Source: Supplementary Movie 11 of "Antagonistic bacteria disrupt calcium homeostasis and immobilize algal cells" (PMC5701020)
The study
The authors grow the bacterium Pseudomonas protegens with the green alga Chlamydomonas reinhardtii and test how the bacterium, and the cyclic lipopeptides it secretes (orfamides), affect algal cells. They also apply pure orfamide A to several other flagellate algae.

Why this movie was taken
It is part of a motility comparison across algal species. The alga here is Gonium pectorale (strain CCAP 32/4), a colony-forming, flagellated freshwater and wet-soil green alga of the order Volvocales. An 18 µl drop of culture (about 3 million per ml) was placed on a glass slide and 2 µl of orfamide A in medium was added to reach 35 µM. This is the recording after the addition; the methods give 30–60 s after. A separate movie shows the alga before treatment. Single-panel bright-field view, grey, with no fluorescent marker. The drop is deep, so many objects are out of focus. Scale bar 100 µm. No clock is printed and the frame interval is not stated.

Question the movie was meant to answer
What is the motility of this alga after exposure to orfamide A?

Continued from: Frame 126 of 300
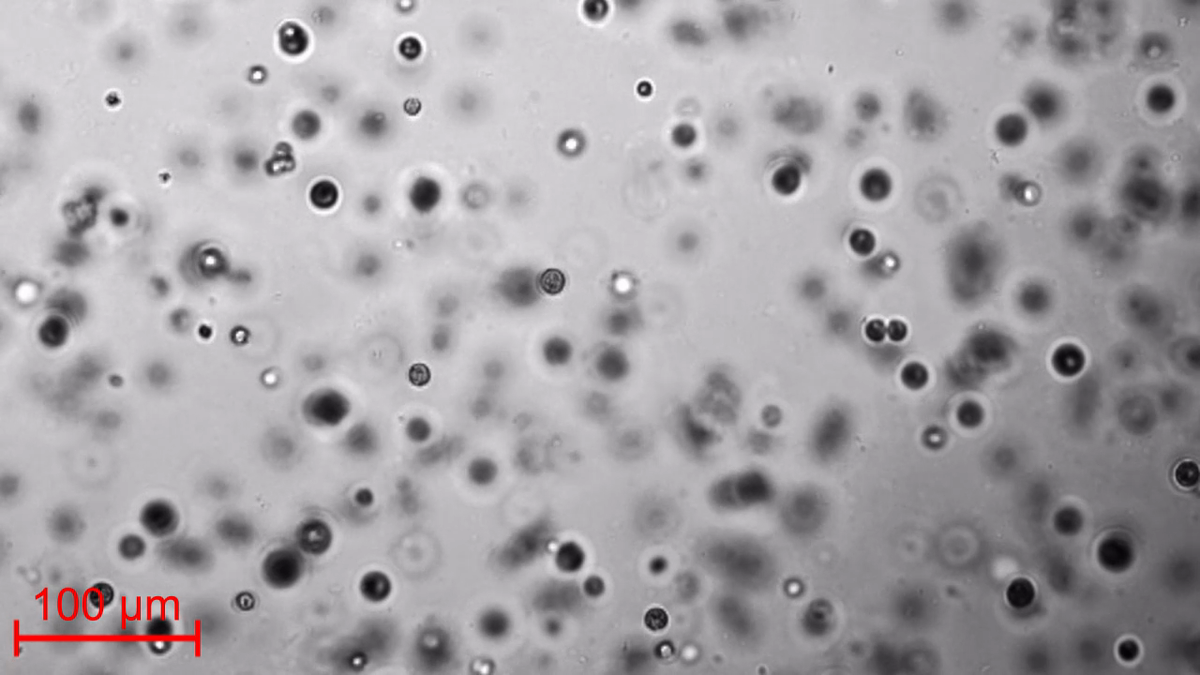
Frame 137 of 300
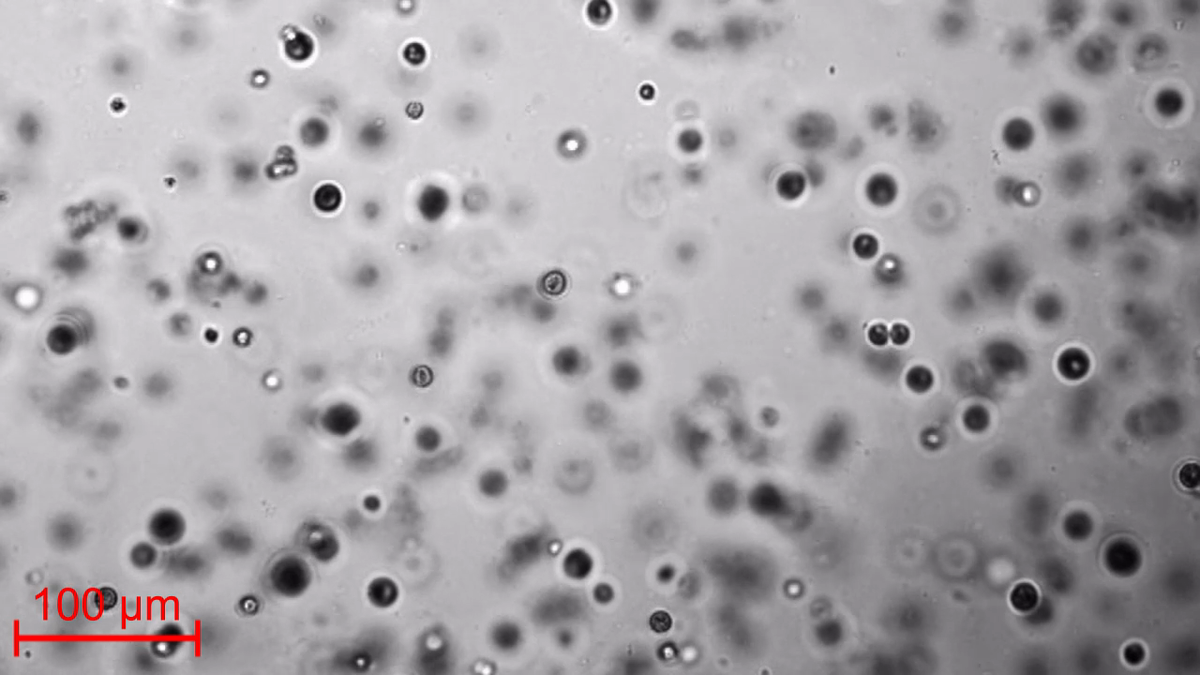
The algae still show no propulsion, and fluid shear continues to sort them by depth. The long blurred body beyond the joined pair now opens out: its dark part advances steadily by about 15–20 µm, leaving a faint lobe almost in place. That weakens my earlier reading of a single colony turning upright, since two bodies crossing at different depths would give the same apparent rotation. The many-lobed body near the edge also looks more like separate round silhouettes, so persistent colonies remain uncertain.

The group of four seems to tip from upright to oblique, but a blurred body sliding from its top to its side produces this change of outline. The four cells themselves stay in the same arrangement, without the spin that vigorous flagella could produce, while their internal divisions grow less distinct as the group leaves focus. The joined pair moves about 3 µm and keeps its orientation. Loss of effective thrust therefore persists without visible lysis; whether flagella were shed or stalled is still unresolved.

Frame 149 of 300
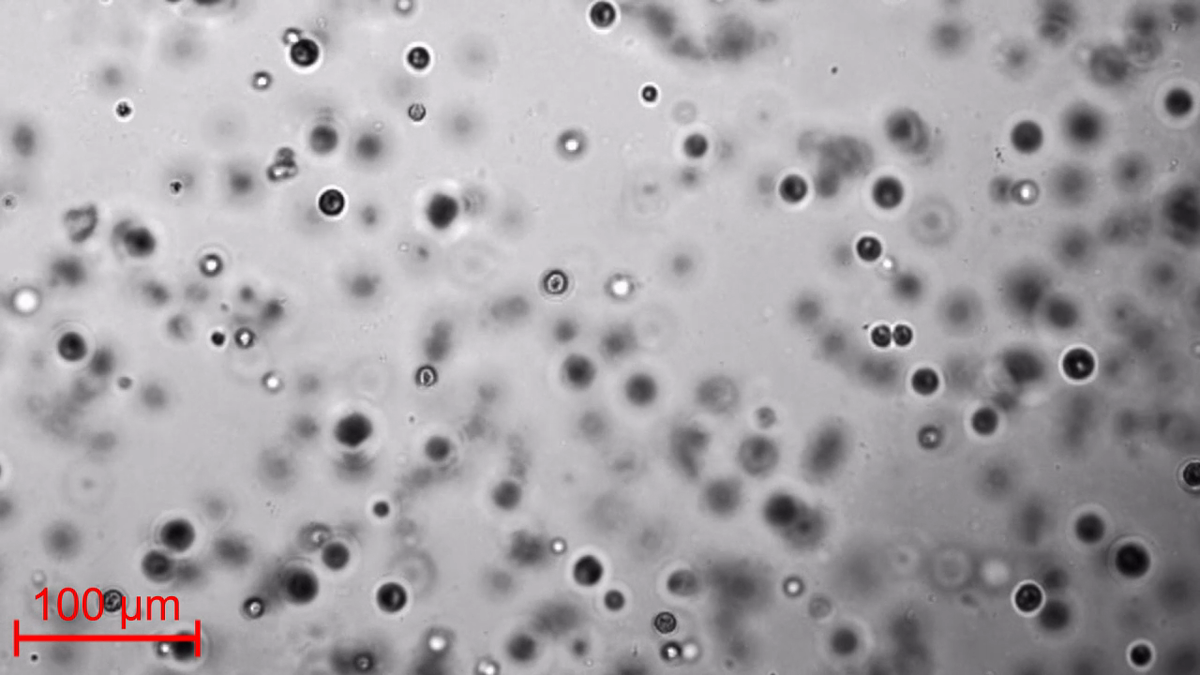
The algae still show no sign of swimming, and shear keeps reshuffling those at different depths. Beside a small bright-centred cell that barely moves, a blurred dark cell slides out steadily by about 10–12 µm. Nearby, a large diffuse body drifts about 16 µm and catches up with a neighbour moving about 7 µm, while a small dark body slips over a fainter one that creeps slightly backward. All of this follows the shared drift, without bursts or turns, as expected for cells whose flagella give no useful thrust.

The silhouette around the group of four shortens from roughly 27 to 18 µm because the blurred body that had overlapped it moves on, over the neighbouring dark cell. What remains is the group itself, hardly displaced, now blurred into a compact ring-like outline as it leaves focus. The joined pair moves only about 2 µm without spinning.

Focused cells keep smooth outlines, so persistent immobility still needs no visible lysis. Shedding and stalled beating cannot be told apart here.

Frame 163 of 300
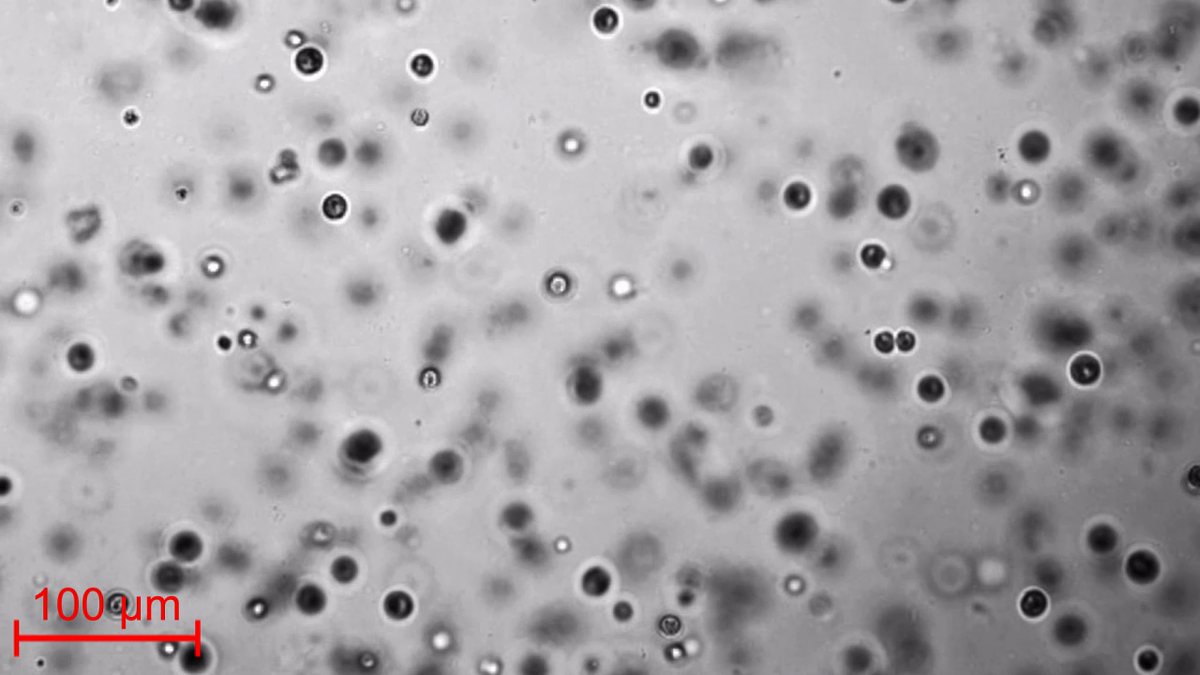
The algae still show no self-propulsion, and shear now brings several of them into line with neighbours at other depths. Near the joined pair, three strongly blurred bodies advance about 14–20 µm on nearly parallel headings without bursts. One closes on an almost stationary neighbour, and another begins to cover a fainter one. Across the field, the fastest deep bodies swing onto a steeper heading by roughly 30° together. Independent swimmers would not turn in step, so this shared veering is strong evidence that a changing current carries them, though it does not exclude feeble beating.

Two other side-by-side silhouettes gradually become single oval or round ones, again more likely overlap than adhesion or fusion. Closer to focus, a dark cell drifts about 4 µm until its image meets a nearly stationary bright speck; its approach is passive, so this is not evidence of attachment.

The joined pair shifts about 3 µm without spinning, and the blurred group of four keeps its outline. Focused cells remain outwardly intact, so effective thrust is still missing without visible lysis.

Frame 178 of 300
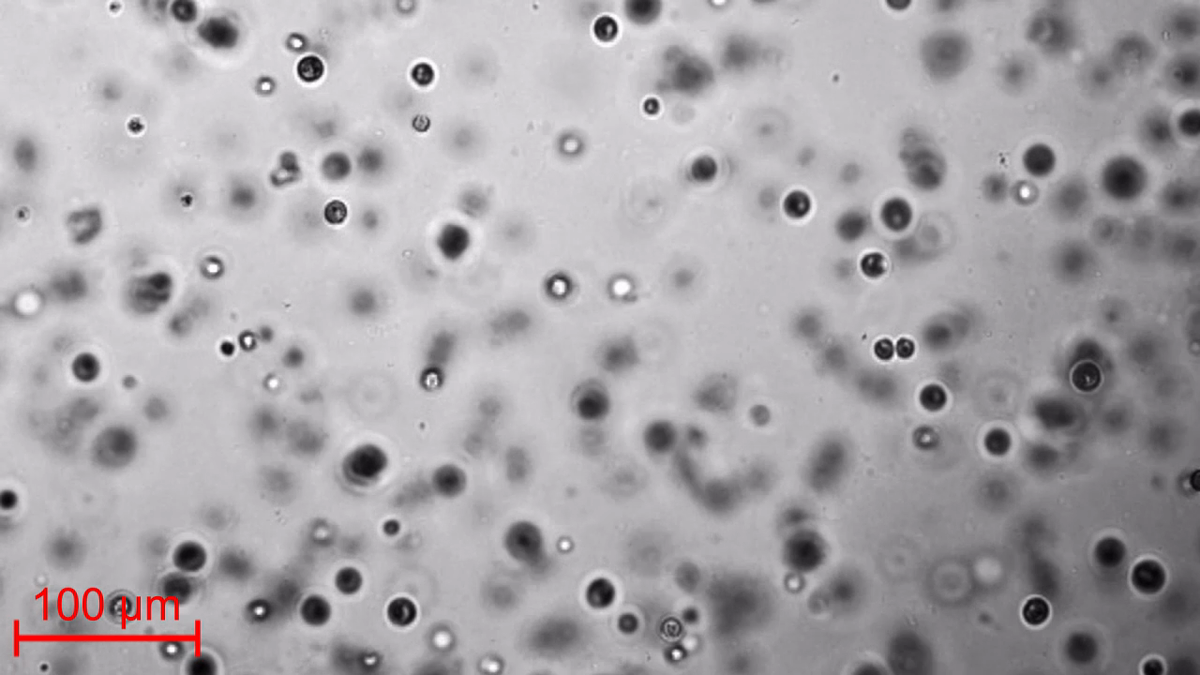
The algae still show no propulsion, and the circulating fluid carries blurred cells behind and past sharper ones. Near the joined pair, a large diffuse body moves steadily about 18 µm until its image slips behind a sharply outlined cell that has itself drifted only about 4 µm. Neighbouring blurred bodies take similar slanting paths without bursts or turns, so cells in one fast layer remain a better explanation than separate swimmers.

An overlapping dark pair becomes one round silhouette while another round body gradually opens into lobes. Crossing in projection probably explains both, although the lobed body could be a small colony turning. The dark cell that had reached a nearly stationary bright speck now slides over it, which supports passive overlap rather than attachment.

The joined pair drifts about 4 µm without spinning. Focused cells keep their outlines, so effective thrust remains absent without visible lysis; weak beating in the deep layers is still possible.

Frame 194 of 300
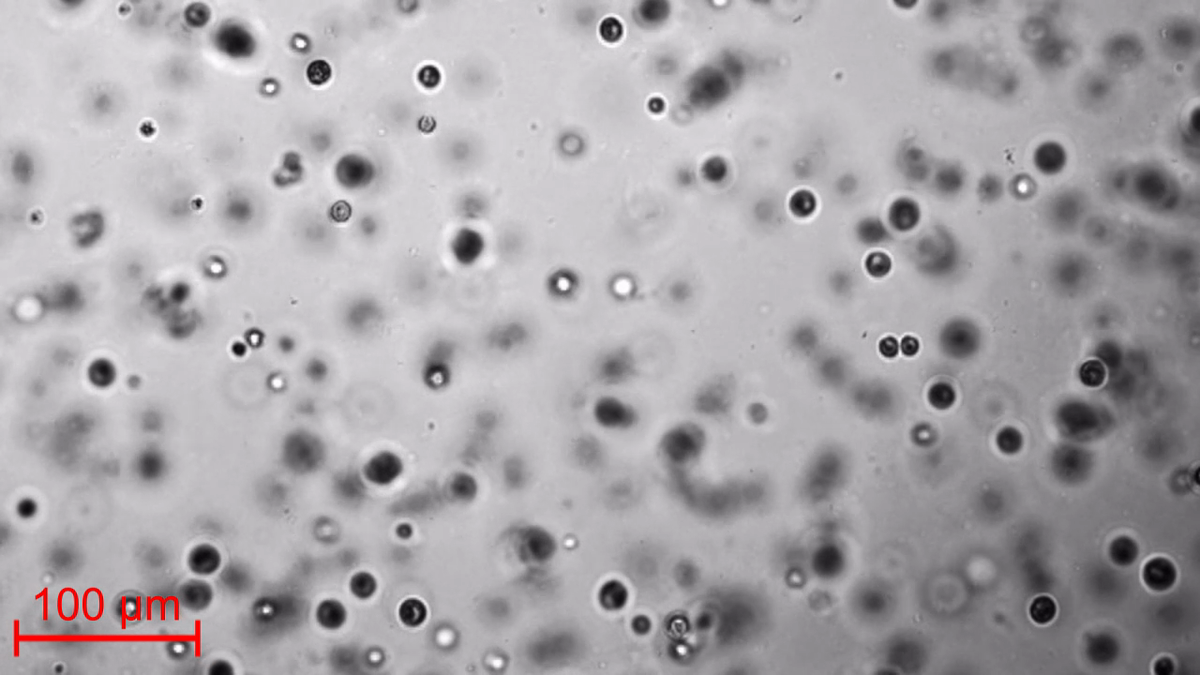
The algae still show no propulsion. Cells deep in the drop are carried about 10–20 µm without bursts, and all the fast ones swing together by roughly 35° onto a shallower heading. So synchronous a turn shows that the current changed direction; cells steering by their own flagella would turn separately. The joined pair near focus moves only about 3 µm and does not spin.

The loose, many-lobed cluster visibly opens as its darkest cell travels about 11 µm, and its rear lobes end up over a faint body that hardly moves. Cells sliding at different depths probably explain most of this, but a colony slowly rolling in the shear is possible. Two faint lobes nearby close steadily into one round body because one catches up with its nearly stationary neighbour, and in the same fluid a large round body drifts about 20 µm while narrowing. That narrowing could be a flat colony turning edge-on, overlapping cells separating or a change of focus, so it does not establish a surviving Gonium plate.

Sharply focused cells keep their outlines, so thrust is still absent without visible lysis; shed and stalled flagella remain indistinguishable.

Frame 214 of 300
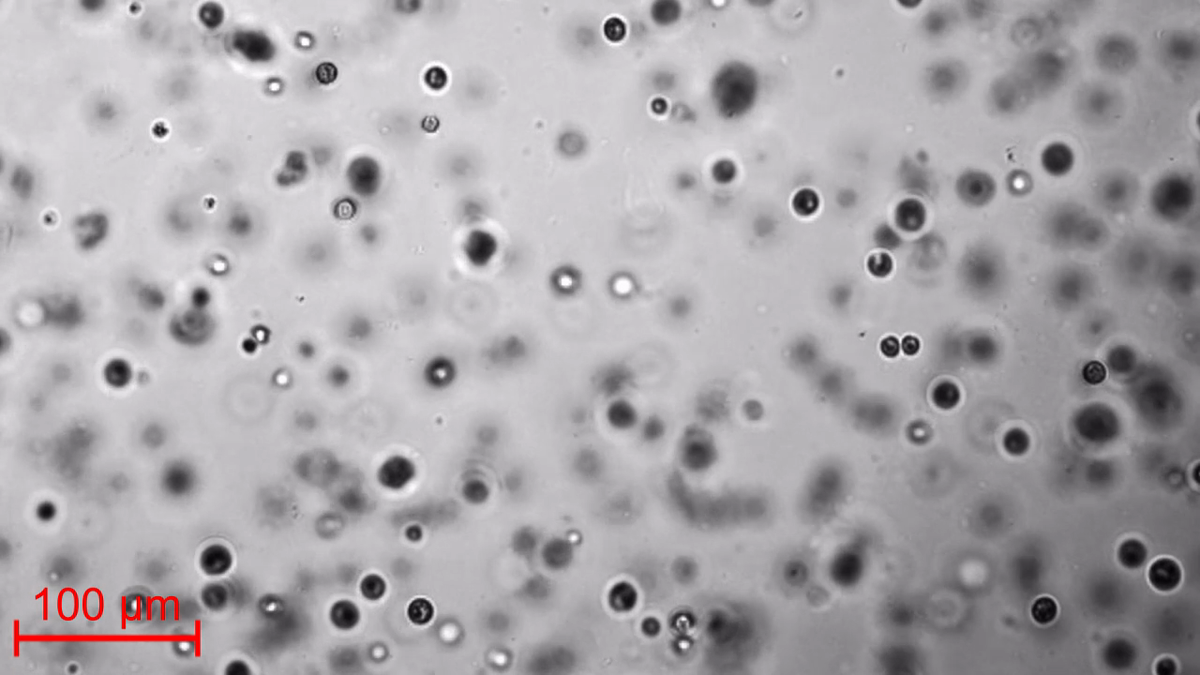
The algae still show no propulsion; the flow keeps separating and aligning cells at different depths. A large, dark, round silhouette fades and gradually opens into two paler lobes while drifting about 12 µm, and two other blurred bodies each part into two. None makes a burst or an independent turn; the fast bodies veer back onto a steeper heading together. Cells sliding out of alignment explain this better than division or bursting, though a small colony turning edge to face is possible. In the loose many-lobed cluster, the dark cell advances about 11 µm while a trailing lobe stays nearly in place, which favours separate cells at different depths over one rolling colony.

A curved row of deeply blurred cells holds its shape while sliding only about 7 µm, far less than the fastest bodies. Blur therefore does not by itself mean fast fluid: blurred cells can lie on either side of focus, and some sit in slower layers.

The joined pair moves about 1 µm without spinning. Focused cells remain intact, so immobility persists without visible lysis, with its flagellar cause unresolved.

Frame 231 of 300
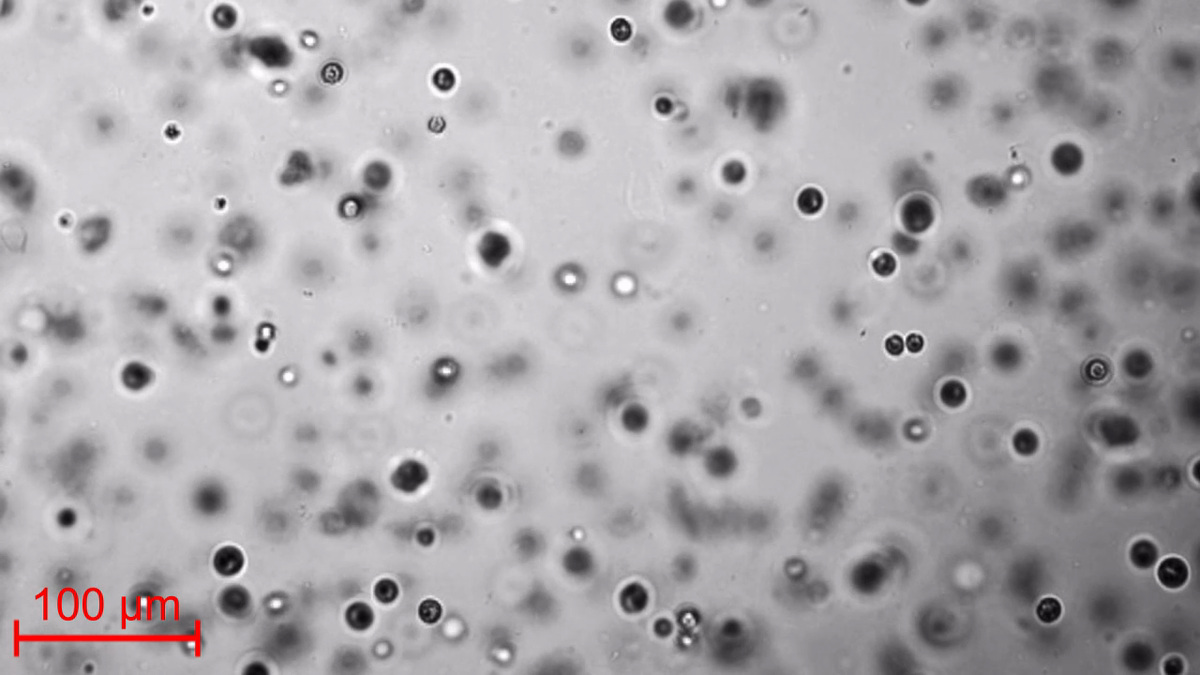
The algae still show no self-propulsion, and differential drift keeps uncovering cells that had been lined up. Deep in the drop, a ring-like body travels steadily about 20 µm, leaves one faint lobe behind and comes to overlap a darker, slower neighbour. Nearby, a round silhouette beneath a small dark cell parts in two because one lobe advances with that cell while the other lags. A large dark body also opens into unequal lobes. No burst or change of heading accompanies these events, so crossing at different depths explains them better than division or colony break-up, although slow rolling remains possible for each blurred body.

Two rows of blurred cells keep their spacing while shifting only about 5 µm together. They could be held by matrix or simply share a slow layer, since passive drift would preserve either arrangement.

The joined pair moves 2–3 µm without spinning, and focused cells stay intact. Sustained loss of thrust still requires no visible lysis; shed and stalled flagella remain indistinguishable.

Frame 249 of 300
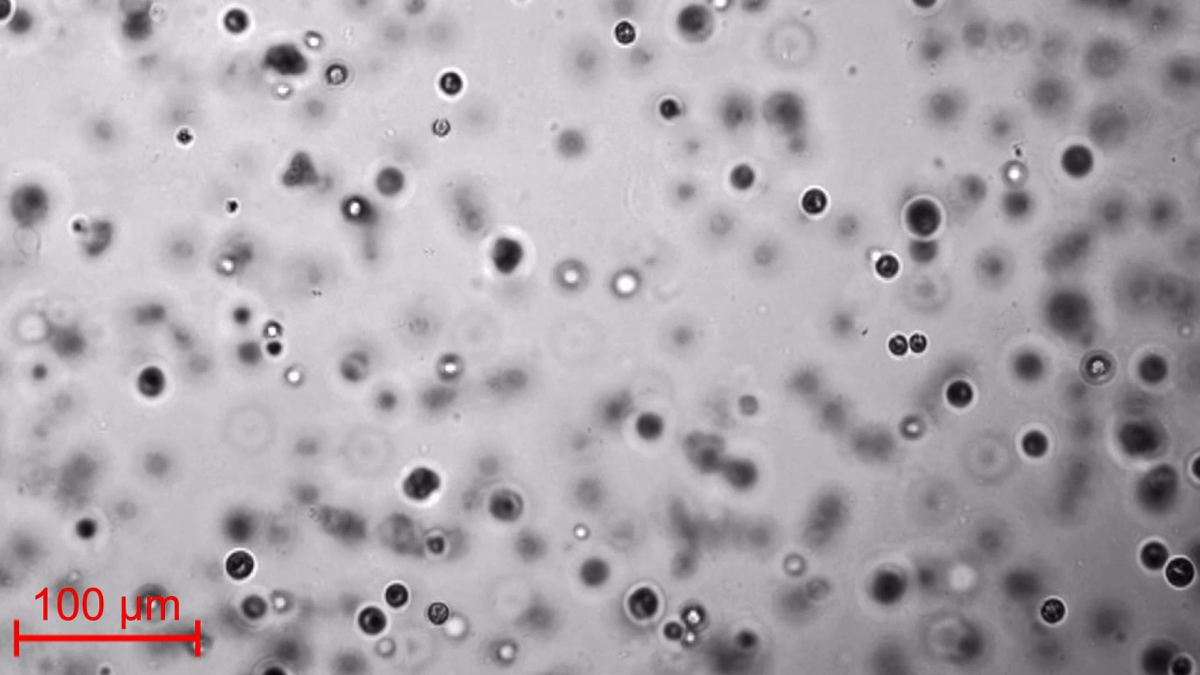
The algae still show no self-propulsion, and the fluid carries deeply blurred bodies fastest. A mottled one, about 20–25 µm across, pulls steadily away from a nearly stationary cluster and comes up against a small dark cell after some 25–30 µm. A blurred dark cell nearby moves about 20 µm along almost the same slanting heading, so both are probably riding one fluid layer rather than swimming. The mottled body could be a small colony or overlapping cells; its texture changes gradually as it travels, which slow rolling or defocus could explain.

Elsewhere, a drifting dark cell overlaps a fainter, slower one to make a single round, divided silhouette, which should not be read as adhesion or division. The curved row of cells keeps its shape while sliding several micrometres, so it remains uncertain whether matrix holds it together.

The joined pair moves only 2–3 µm without spinning, and focused cells stay outwardly intact. Effective flagellar thrust has not returned, though weak beating in the deep layers is not excluded.

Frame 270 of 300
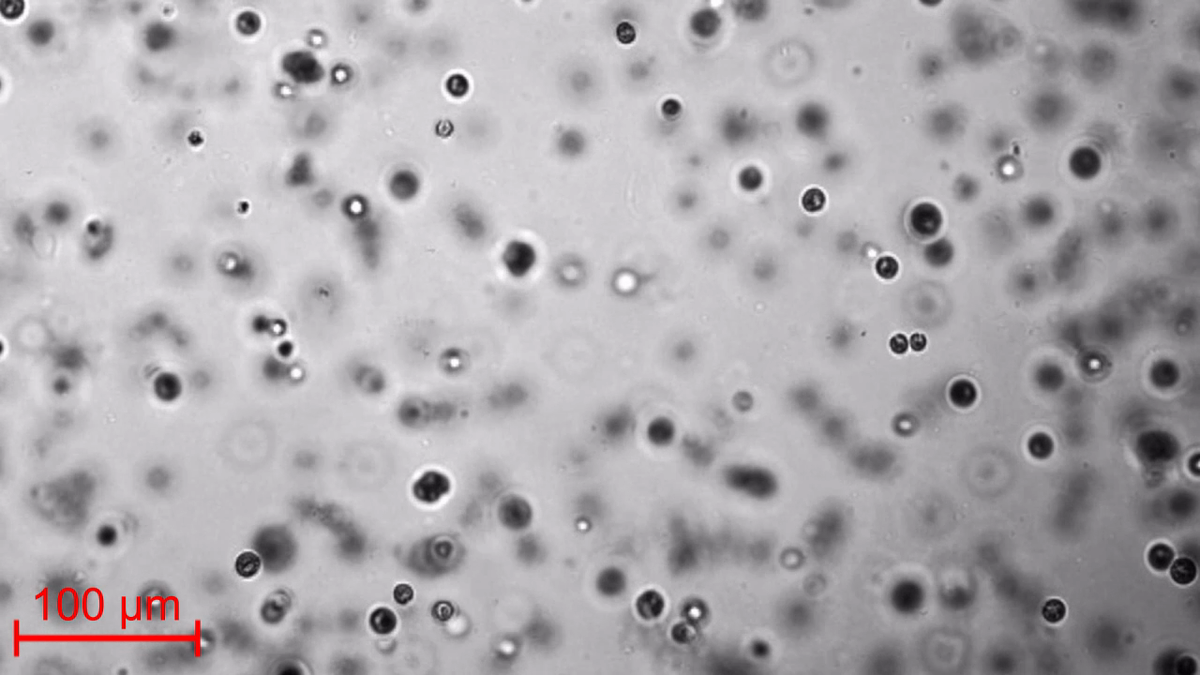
The algae still show no self-propulsion, and the flow keeps carrying deep bodies past slower cells. One blurred dark cell travels steadily about 20–25 µm and covers a fainter neighbour, making one large round silhouette. Beside it, a mottled body moves about 20 µm along a similar slanting path until it surrounds the image of a small cell that shifts only about 5 µm. Neither turns nor speeds up, so a shared fluid layer explains both better than swimming or engulfment.

Between them, another mottled body gradually narrows into an oblique band about 40 µm long. A flat Gonium plate rolling edge-on in shear would look like this, but a faint spot at its rear lines up with it, so overlap could add to its length. Broad, grainy bodies elsewhere keep open the possibility that some colonies persist, unpropelled.

The joined pair barely moves and does not spin, and focused cells stay intact. Thrust has not visibly returned; whether flagella were shed or stalled remains unresolved.

